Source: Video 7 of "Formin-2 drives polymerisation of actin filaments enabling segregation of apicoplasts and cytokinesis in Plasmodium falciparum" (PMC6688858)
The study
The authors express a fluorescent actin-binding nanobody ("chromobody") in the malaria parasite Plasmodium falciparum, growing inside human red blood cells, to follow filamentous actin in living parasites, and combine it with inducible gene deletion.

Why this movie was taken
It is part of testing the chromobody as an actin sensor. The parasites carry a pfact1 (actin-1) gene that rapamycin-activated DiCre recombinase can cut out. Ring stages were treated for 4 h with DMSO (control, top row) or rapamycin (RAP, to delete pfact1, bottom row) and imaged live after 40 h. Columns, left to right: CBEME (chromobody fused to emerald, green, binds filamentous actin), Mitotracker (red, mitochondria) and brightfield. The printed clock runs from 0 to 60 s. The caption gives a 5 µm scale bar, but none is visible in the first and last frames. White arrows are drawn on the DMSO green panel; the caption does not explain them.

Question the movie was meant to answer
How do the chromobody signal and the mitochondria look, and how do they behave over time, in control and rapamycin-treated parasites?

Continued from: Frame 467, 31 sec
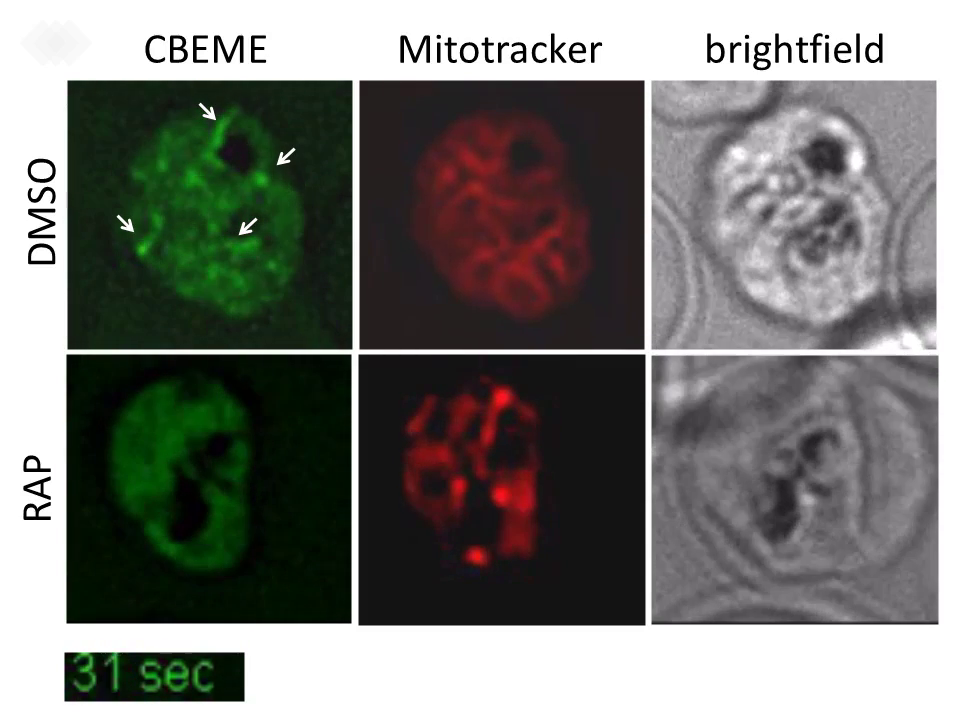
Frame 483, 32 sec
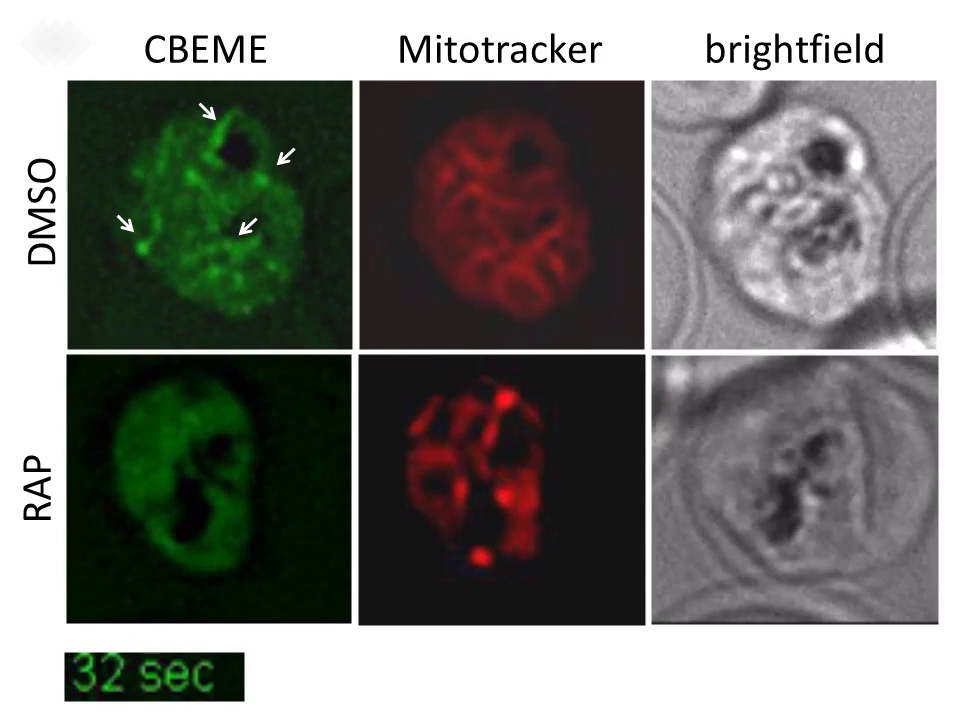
The control parasite's inner actin lengthens rather than breaks in this one-second step. The segment at the innermost arrow dims a little but stays continuous, and a faint line reappears from it toward the peripheral foot. A change this fast along a path already used favours a filament tilting back toward the optical plane, though fast annealing is possible. The peripheral foot rounds up into a compact focus at its usual site, with the upper piece separate, so the foot remains a good candidate for an anchor. The rod curving along the round pigment body persists. Mitochondrial branches and pigment barely change, so whole-cell movement is an unlikely cause.

After rapamycin, the host-cell outline and inner folds change abruptly in brightfield, while the parasite, its voids and its mitochondrial loops shift together by a small amount. The host cell probably flexed or tilted, carrying the parasite passively. The chromobody remains strand-free.

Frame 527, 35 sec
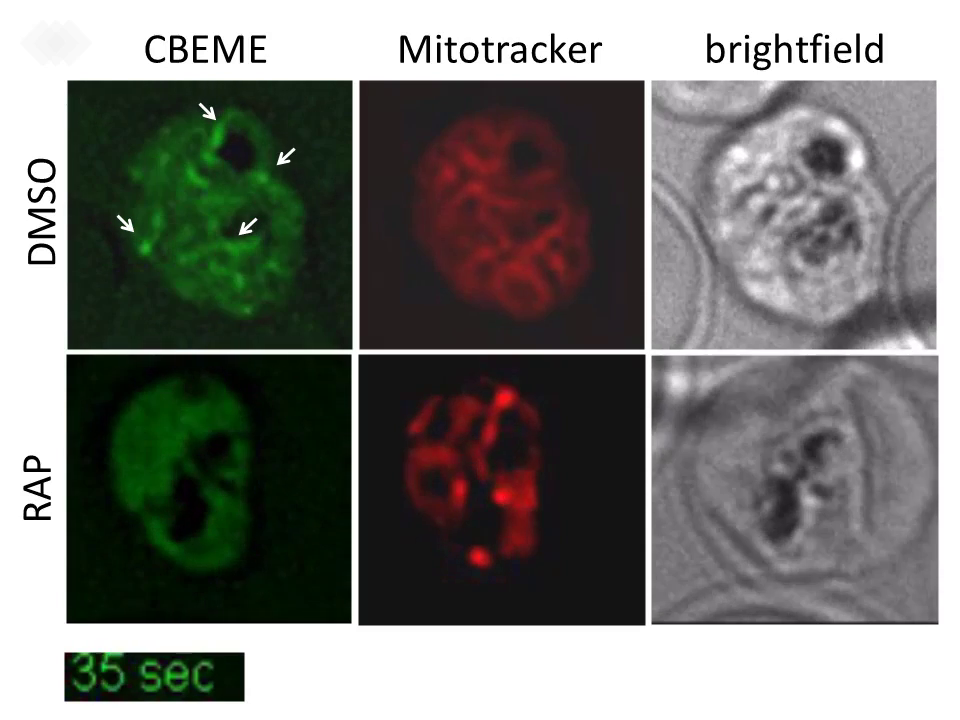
The control parasite's long inner actin strand comes back. By 33 s a clear line runs from near the peripheral foot to the innermost arrow, and at 35 s it is nearly continuous through the arrow segment, with shorter strands below it. Another return along the same course again favours a persistent filament moving through the optical plane, though annealing of pieces is possible. The arrow end still lines the dark region over the looser pigment cluster. The peripheral foot dims near 34 s, then brightens at its usual site, still separate from the upper piece. The rod along the round pigment body becomes shorter and more compact as its far end fades. The mitochondrial branches keep their layout, so they do not track these actin changes.

After rapamycin, the chromobody remains strand-free. The parasite's margin notches more clearly and the host-cell folds shift, while the mitochondrial loops keep their connections. Passive deformation or tilt probably explains this; shape change alone does not indicate actin activity.

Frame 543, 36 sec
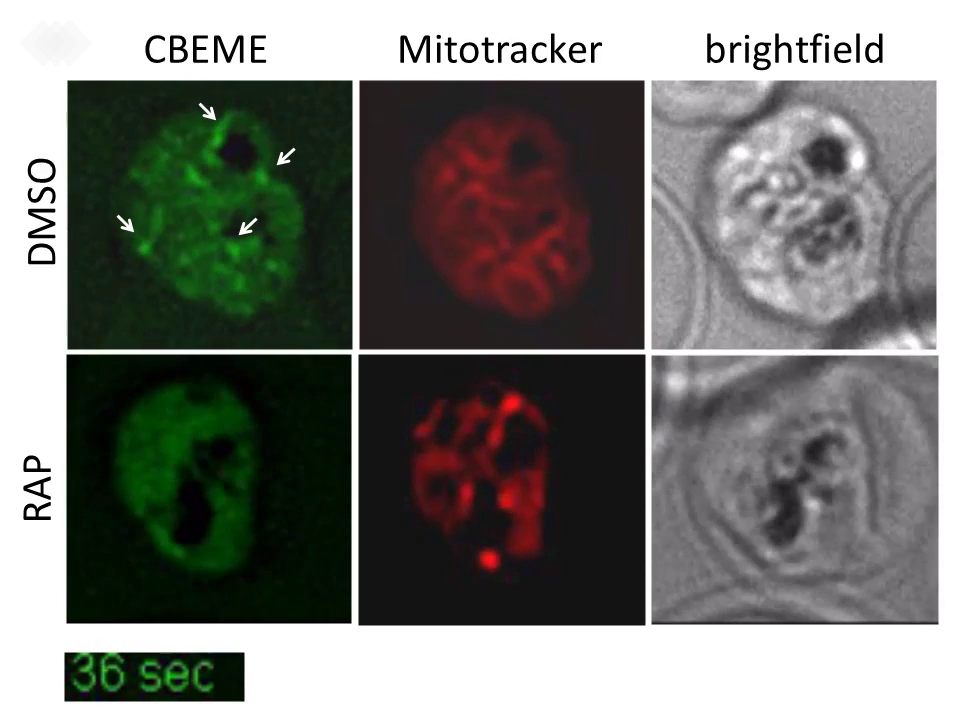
The control parasite's inner actin concentrates at one point in a single step of at most a second. A compact bright focus appears on the strand just below the innermost arrow, while the rest of the arrow segment persists and the line toward the peripheral foot dims without vanishing. Filaments crossing or bunching, or part of a filament tipping toward the optical axis, would look like this; local assembly is also possible. The peripheral foot dims without leaving its site, and the foci flanking the round pigment body remain. The mitochondrial branches keep their layout, although slightly altered pigment texture means a small focus change may contribute.

After rapamycin, the chromobody remains strand-free. The parasite and its mitochondrial loops and round bodies shift sideways together, as the host-cell folds change, and the notch in the parasite's margin largely smooths out. That reversal, without any visible filaments, supports passive deformation or tilt rather than a lasting constriction.

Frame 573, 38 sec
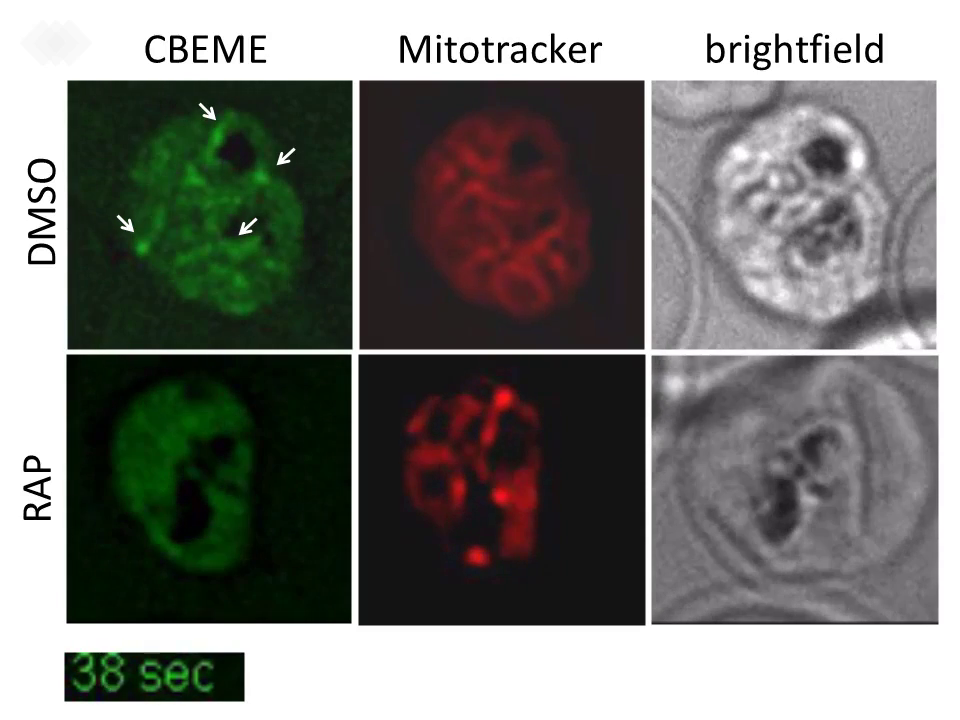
The control parasite's inner actin spreads back into a line. The compact focus below the innermost arrow lasts through 37 s, then gives way by 38 s to a broader bar, while the stretch toward the peripheral foot brightens so that most of the long path is traceable again. A filament that had tipped toward the optical axis and is now lying flatter would look like this; a small bundle loosening is another possibility. The peripheral foot brightens at its usual site while its shaft stays faint, so its dimming at 36 s was not a loss of the structure. The rod and focus flanking the round pigment body persist, and the mitochondrial branches barely move.

After rapamycin, the parasite, its voids and its mitochondrial loops shift together, mostly by 37 s, as the host-cell outline and fold become clearer in brightfield. Passive movement with tilt or refocusing remains the likeliest cause. The chromobody stays strand-free, so this displacement shows no sign of filament involvement.

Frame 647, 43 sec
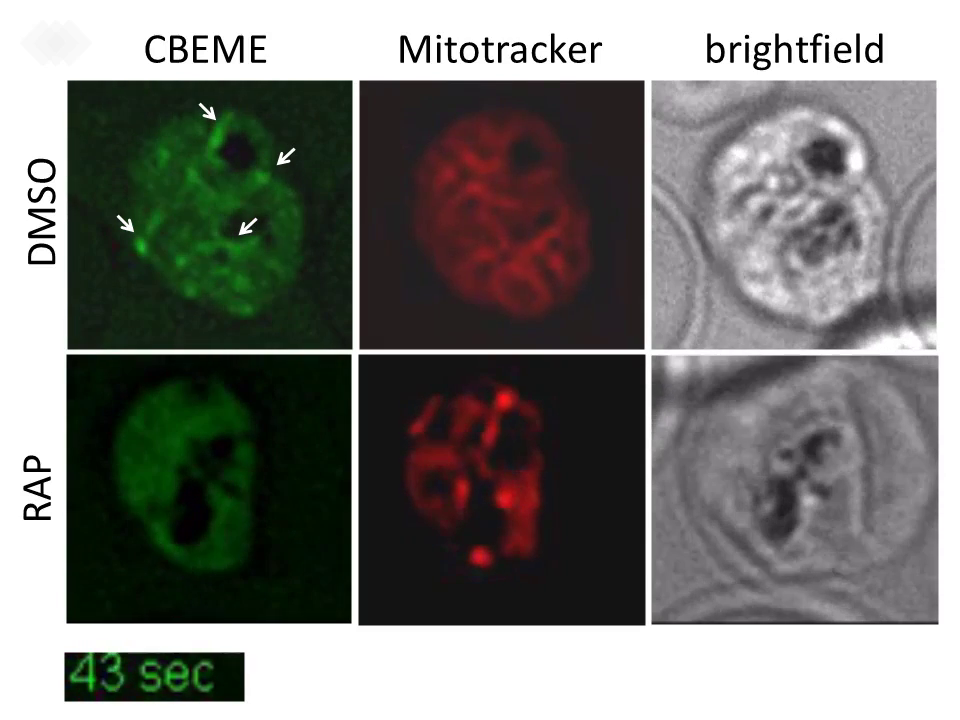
The control parasite's long inner strand persists to about 40 s, then reorganises. At 41 s it breaks between the innermost arrow and a focus near the peripheral foot, and that focus becomes compact and bright. By 43 s the actin at the arrow arches over a small dark spot, along the lower edge of the larger dark region at the looser pigment cluster. Actin bending around a vacuole or vesicle would look like this, but the probe's exclusion from such a compartment can also sharpen its border. At the periphery, the foot and shaft draw together into a streak at about 40 s and part again by 43 s, with the foot bright and elongated, so these separations are probably not permanent severing. The rod along the round pigment body stays in place and grows clearer. Pigment and mitochondrial branches barely change, arguing against whole-cell movement.

After rapamycin, the chromobody remains strand-free. The mitochondrial loops and round bodies keep their arrangement with a slight common shift, probably through passive tilt or focus.

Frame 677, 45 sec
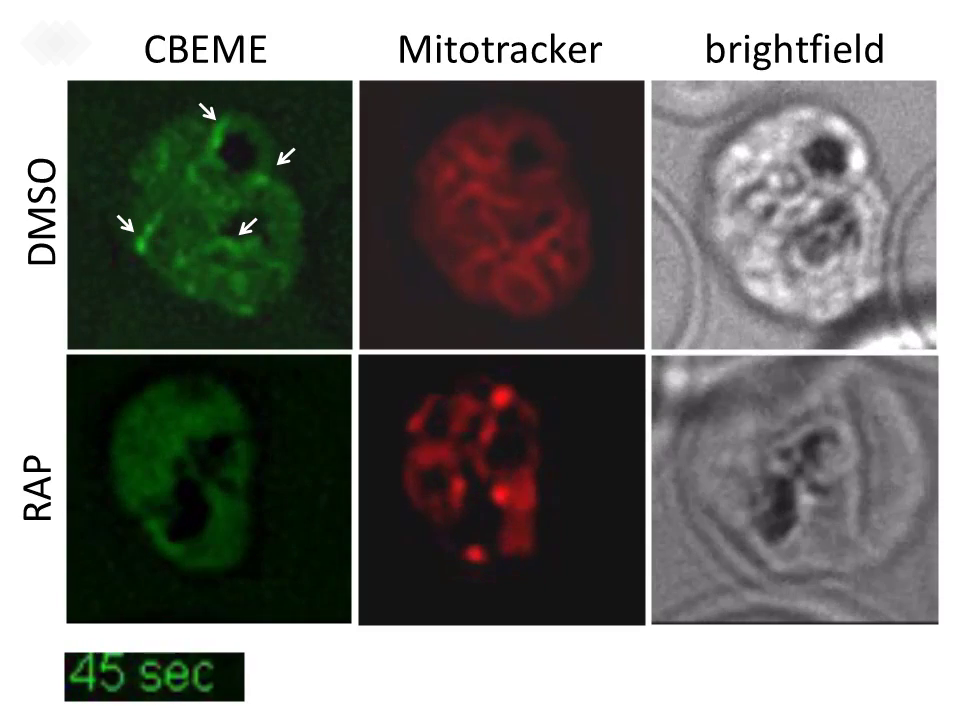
The control parasite's actin regains linear form at several sites, most visibly between 44 and 45 s. At the periphery, the foot is still compact near 44 s, then joins its shaft to make a nearly continuous rod. Because the foot has held its site through each separation, this again suggests a flexible filament or bundle on a fixed base, swinging back into the optical plane; annealing or regrowth across the gap would look similar. The curved segment at the innermost arrow becomes longer and clearer as many dots below it fade, so some dots may have been filaments seen in cross-section, though disassembly is possible. The rod along the pigment body persists. The mitochondrial branches hardly move, so these changes are largely specific to actin.

After rapamycin, the parasite, voids and mitochondrial loops shift sideways together, while host-cell outlines change and the margin notches slightly again. The chromobody stays strand-free, so passive movement or tilt remains likeliest.

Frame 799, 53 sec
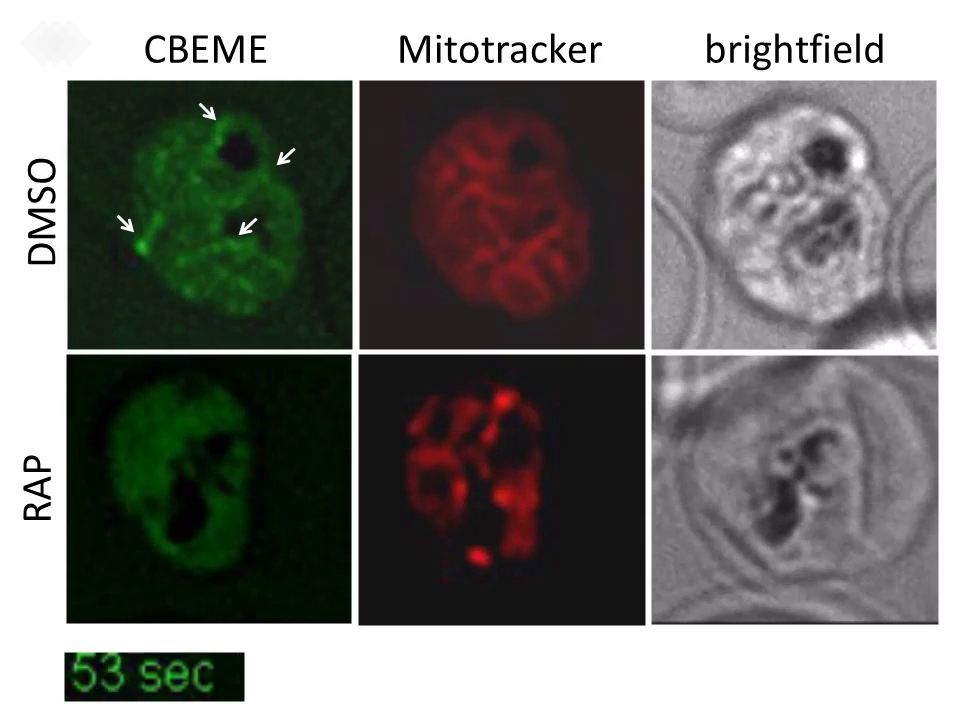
The control parasite's long inner actin strand is restored and then held. From about 48 s a curved strand runs from the innermost arrow, over the small dark spot, toward the focus near the peripheral foot; it weakens on the foot's side around 51-52 s and is nearly continuous again at 53 s. Its return along a similar course favours a long-lived filament re-entering the optical plane, although alignment of short filaments is possible. The peripheral shaft stays joined to its foot through these seconds, giving a steady rod on a fixed base. The rod along the round pigment body dims only slightly, while the focus across that body blurs by about 50 s, so that site is less stable than the foot. The mitochondrial branches keep their layout.

After rapamycin, the chromobody remains strand-free. The round mitochondrial bodies blur or elongate slightly as the pigment sharpens, so refocusing or tilt probably explains their change, while the loops persist.

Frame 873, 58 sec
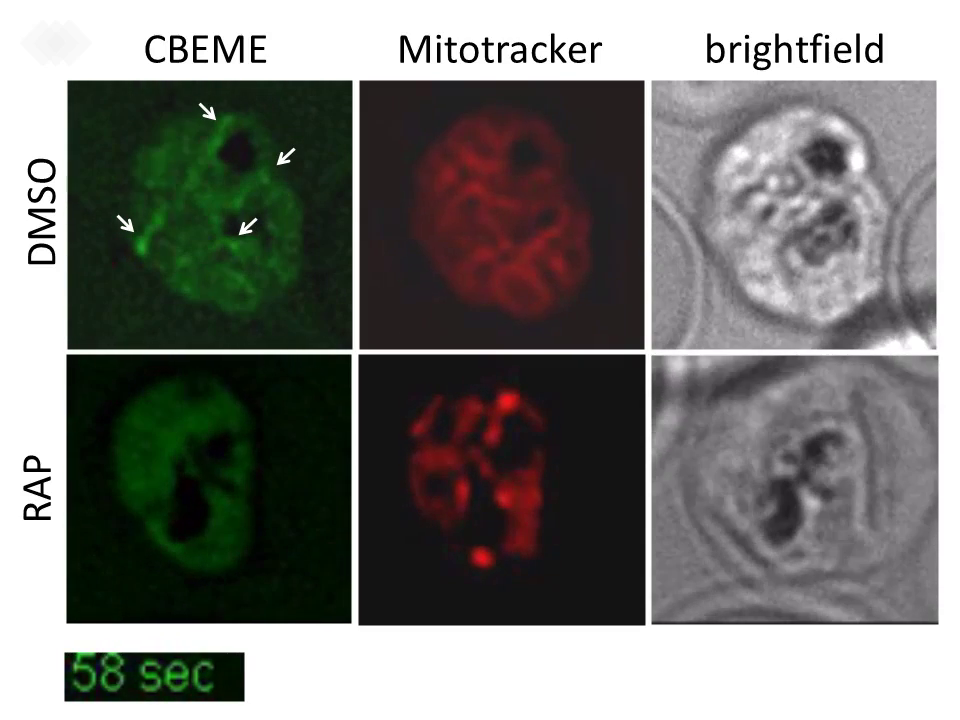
The control parasite holds its long inner actin strand for several seconds, then loses it late and quickly. Much of the strand between the innermost arrow and the focus near the peripheral foot is still traceable at 57 s; by 58 s a short, bright piece remains at the arrow and the focus stands alone, with curved fragments below. A filament tilting out of the optical plane fits the repeated returns along this path, but severing or fast disassembly would look the same. The rod along the round pigment body persists, slightly dimmer. The peripheral foot remains joined to its bent shaft without leaving its place, which still fits a flexible filament on a fixed base. The mitochondrial branches keep their layout.

After rapamycin, the chromobody remains strand-free. The parasite, voids and mitochondrial loops shift together by 58 s as the host-cell edge changes, and the mitochondrial bodies look rounder again, supporting passive tilt or refocusing.

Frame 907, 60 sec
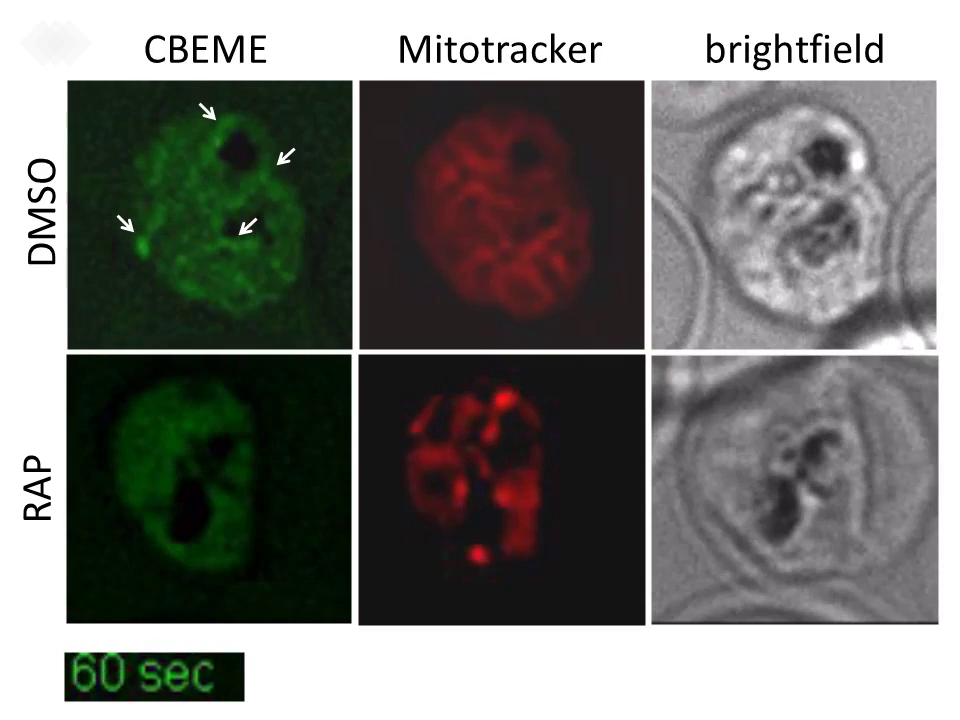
The control parasite ends the minute with its long inner strand incomplete. The piece at the innermost arrow lengthens slightly into an arched segment along the dark region at the looser pigment cluster, but the stretch toward the peripheral foot stays weak. At the periphery, foot and shaft dim together and their link weakens, while the foot keeps its usual site; a flexible filament on a fixed base tilting out of the optical plane fits, though disassembly of the shaft is possible. Actin still borders the round pigment body. The mitochondrial branches keep their layout.

After rapamycin, the host-cell outline and fold shift and sharpen in brightfield, while the mitochondrial loops move only slightly with the parasite, probably passively. The chromobody has formed no strand all minute, supporting its use as an actin-1 filament sensor. With one parasite per condition, the mitochondrial difference cannot be assigned to actin loss, and fixed schizonts lacking actin-1 had mitochondria like controls (PMC5557482). The control branches did not follow the actin, but their earlier dye release means that mitochondrion may no longer be healthy.

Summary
*Plasmodium falciparum* actin-1 assembles into filaments that the chromobody binds, while unbound probe fills the cytoplasm. At 0 s, the control parasite has rods, curved strands and foci at its periphery, beside the round haemozoin body and deeper inside. Over the minute this network keeps changing form. An inner strand first links the innermost arrow to the opposite edge (about 3-9 s); that streak fades by 13 s. A second path, from the arrow toward the peripheral foot, is clear near 14-16, 26-28, 33-35, 37-40, 48-50 and 53-57 s and repeatedly loses its middle while its ends persist. This favours persistent flexible filaments crossing the optical plane, although severing and annealing remain possible. The peripheral foot stays within about 4% of the parasite's length while its shaft joins and separates, so it is probably an anchor. After rapamycin, the chromobody stays smooth from 0 to 60 s. The control mitochondrion releases Mitotracker into the cytoplasm between about 5 and 17 s; the treated one does not. Both keep their layout, and the treated parasite mostly shifts passively. Chromobody signal falls by 58% in the control and 47% after rapamycin, probably through bleaching.

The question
The movie answers the chromobody part clearly for these two parasites: filaments are present and dynamic in the control, and none is visible after rapamycin. That supports actin-1-dependent labelling, although the movie does not itself verify deletion. It answers the mitochondrial part only partly. Control tubules are thin and branched, then blur as dye spreads; treated mitochondria form thicker loops with round bodies that stay sharp. One parasite per condition, possible stage differences and a single plane prevent assigning this difference to actin loss, and earlier work found mitochondrial architecture indistinguishable from controls after pfact1 deletion (PMC5557482). Filament turnover cannot be separated from movement through focus.

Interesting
1. The peripheral foot stays at one site while its shaft comes and goes (joined at 0, 26, 40 and 45-58 s; weakly linked near 14 and 32-38 s). It could be a nucleation or membrane-attachment site. I am moderately sure of the anchoring, not of its identity. Fast volumetric imaging, photobleaching recovery and tagged formins would test it.

2. Control Mitotracker redistributes: from 5 to 16-19 s tubule peaks fall by nearly half and cytoplasmic haze rises about 60%, while the total barely changes and brightfield and actin detail stay sharp. Bleaching and focus therefore explain it poorly. Light-induced depolarisation releases Mitotracker Red in mammalian cells (PMC8161535) and is the likeliest cause; confidence in redistribution is high, in depolarisation moderate. Varied illumination, a second potential dye and an uncoupler control would test it. Actin remains dynamic afterwards.

3. Control actin borders the round haemozoin body and, as a second probe-free region widens over the looser pigment cluster, the inner segment lines its edge too. Actin might lie against digestive vacuoles, but probe exclusion sharpens such borders, and two pigment centres could mean two parasites in one cell; confidence is low. Vacuole-membrane and nuclear markers would test this. In fixed parasites, actin filaments connect apicoplasts (PMC5557482), so an apicoplast marker would show whether the long strand does so here.

